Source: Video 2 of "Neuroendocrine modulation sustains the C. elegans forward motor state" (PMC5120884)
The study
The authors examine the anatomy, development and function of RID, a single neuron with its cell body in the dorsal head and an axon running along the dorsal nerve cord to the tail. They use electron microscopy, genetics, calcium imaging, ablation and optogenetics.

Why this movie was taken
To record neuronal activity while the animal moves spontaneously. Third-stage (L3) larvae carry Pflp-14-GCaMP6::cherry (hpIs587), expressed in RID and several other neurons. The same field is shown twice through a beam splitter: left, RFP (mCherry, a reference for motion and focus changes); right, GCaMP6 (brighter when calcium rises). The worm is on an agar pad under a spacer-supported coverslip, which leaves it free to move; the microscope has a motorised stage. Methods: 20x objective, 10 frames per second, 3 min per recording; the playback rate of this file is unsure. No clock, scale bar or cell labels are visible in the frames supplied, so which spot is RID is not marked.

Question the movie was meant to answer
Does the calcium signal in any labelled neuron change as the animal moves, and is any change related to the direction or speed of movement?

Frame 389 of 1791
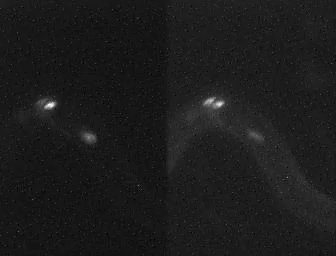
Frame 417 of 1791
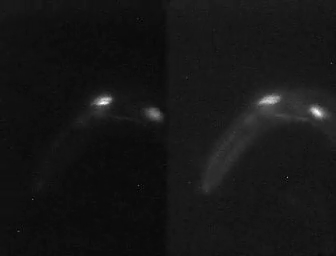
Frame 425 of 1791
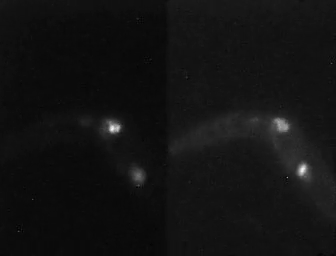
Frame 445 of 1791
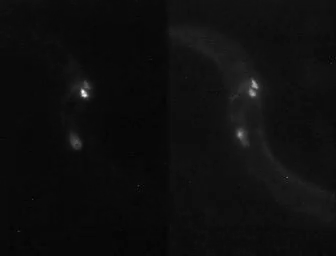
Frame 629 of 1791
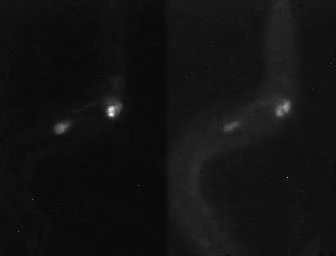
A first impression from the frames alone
A second flp-14 neuron starts a large calcium episode before a reversal and stays elevated after it ends. Seen: this body's GCaMP6-to-mCherry ratio starts to climb about 1 s (at the recording rate) before the reversal near 41-43 s. It reaches about four times baseline during the reversal while mCherry changes little. It returns to baseline only by about 51-52 s, some 8 s after forward crawling resumed. The background concerns RID, and this cell's sign and side fit RID poorly. Inference: the early rise suggests a decision or arousal signal rather than simple feedback from backward movement. The long tail outlasts the behaviour and is probably longer than sensor decay alone would give, so sustained calcium or repeated activity is possible. During the tail this cell and the anterior soma are elevated together, so the two are not strictly antagonistic. Only one such episode occurs.

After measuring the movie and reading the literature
A neuron brightens before one reversal of two
In one worm, a labelled nerve cell other than the one being studied began a large calcium rise about two seconds before the animal backed up, but it stayed silent during a second reversal of similar size, so it does not simply signal reversing.

The most important result is a counterexample. The cell flared around one reversal, but the worm reversed at least twice, and the cell answered 1 of 2.

The movie follows RID, whose calcium rises in forward runs. Behind the anterior somata, and slightly across the midline, lies a second labelled body. Its GCaMP/mCherry ratio climbs from 0.53 to 2.43 near frame 421 while mCherry hardly changes. Enlarged, the body is at least two cells. The head-side one rises from 0.74 to about 3-5; its neighbour stays near 0.45 apart from blurred frames at 415-421. Focus or display scaling would not pick one of two touching cells.

The body wave gives the timing without stage drift. The worm crawls forward to frame 400, pauses, backs up at about 413-424 and goes forward again by 430. The rise crosses threshold at 394-397 in four of four windows, before the pause by 0.6-0.9 s and before backing by nearly 2 s. The same rule gives no false alarm in 410 later frames. So, for this event, feedback from backward movement did not start the rise.

At frames 656-667 the worm backs up again. Two bends slide headward by 54 and at least 66 px, comparable with 56 px in the first reversal, and the frames show it plainly. The ratio stays at 0.66-0.79. Later pauses and slow stretches also give at most 0.87. The cell therefore does not signal reversing, pausing or slowing in general. The two reversals differ: the first interrupted fast crawling after a pause, the second slow crawling without such a pause. Selective recruitment, an unseen stimulus, or coincidence all fit; the movie cannot decide. 'Decision' and 'arousal' are untested.

The tail decays with a time constant of 3-5 s, and its length depends on the window. The drop near frame 500 arises partly because the silent neighbour comes into focus; the active spot is visible to about 523. Activity beyond sensor decay is not shown. Overlap with the head-side anterior soma at 451-511 is real.

The paper's calcium figures plot RID only. It excludes other Pflp-14 cells from the forward correlation, and reports that stimulating all of them caused reversals. RIS is the nearest known pre-reversal signal; AVA has a similar late peak and slow decay. What remains new is small: one pre-stop transient in one unidentified cell of one animal. No other movie shows calcium, so repetition is untested.

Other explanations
1) Sensory response to an unrecorded stimulus (touch, gas, light) that also triggered reversal 1: about 30%. It explains a response in 1 of 2 reversals as well as the best explanation does; no stimulus is visible.
2) Coincidence of a spontaneous transient with one reversal: about 18%, raised because reversal 2 has none. One transient in the 145 s that can be judged (frames 340-1789) overlaps 1 of 2 reversals.
3) Motor feedback starting the rise: about 4%. It begins during forward movement, and reversal 2 with the same backward travel has no rise.
4) Focus, overlap or display artefact for the rise: about 2%. Both channels come from the same frame, GCaMP rises while mCherry does not, and the neighbour is flat. It does distort the end of the tail.
5) RID: about 1%. Wrong place (other side of the midline) and opposite sign to Fig 4.
Identity candidates, none proven: AIM, AVK (source's guesses), RMG, AVD, AQR. AIY is disfavoured (falls at reversal onset).

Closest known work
Nearest: PMC6736843 (opened, passages): RIS calcium rises during slowing, before reversals. Same lead; but RIS falls during reversal, and its signal is mainly in the nerve-ring axon.
PMC5120884 (opened, source): pooled Pflp-14 activation causes reversals; no trace of such a cell.
PMC8439659 (opened, passages): AVA starts at backward onset, peaks near its end and decays slowly. Same peak and tail, no 2 s lead.
PMC8601619 (opened, passages): flp-14 in RMG, RID, IL2, AVD, AVM; flp-14 from glr-1 interneurons supports reversals. No calcium timing.
PMC13732711 (opened, passages): flp-14 in URX, PQR, RMG, RID, AVB, PVC.
PMC8139836 (opened, passages): AIY, opposite sign.
PMC11532408 (opened, passages): AVK activity follows speed.
Left as new: one pre-stop transient in one unidentified non-RID Pflp-14 cell, absent from a second reversal.

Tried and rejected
My earlier count of one clear reversal: rejected after checks. Duplicate frames: none. Saturation over 391-535: at most 1 pixel per half. Frame-to-frame neuron displacement as velocity: contaminated by stage moves. Curvature wave used instead; its automatic shift estimate gives wrong values when the visible body is short, so reversals were confirmed by bend positions and by eye. Apparent backing at 1720-1726: poor correlation (0.3), not counted. Anterior ratio by automatic tracking jumps between two somata and was not used. Pixel size is uncertain (20x in one Methods passage, 40x in the locomotion one), so no distance in um is used.

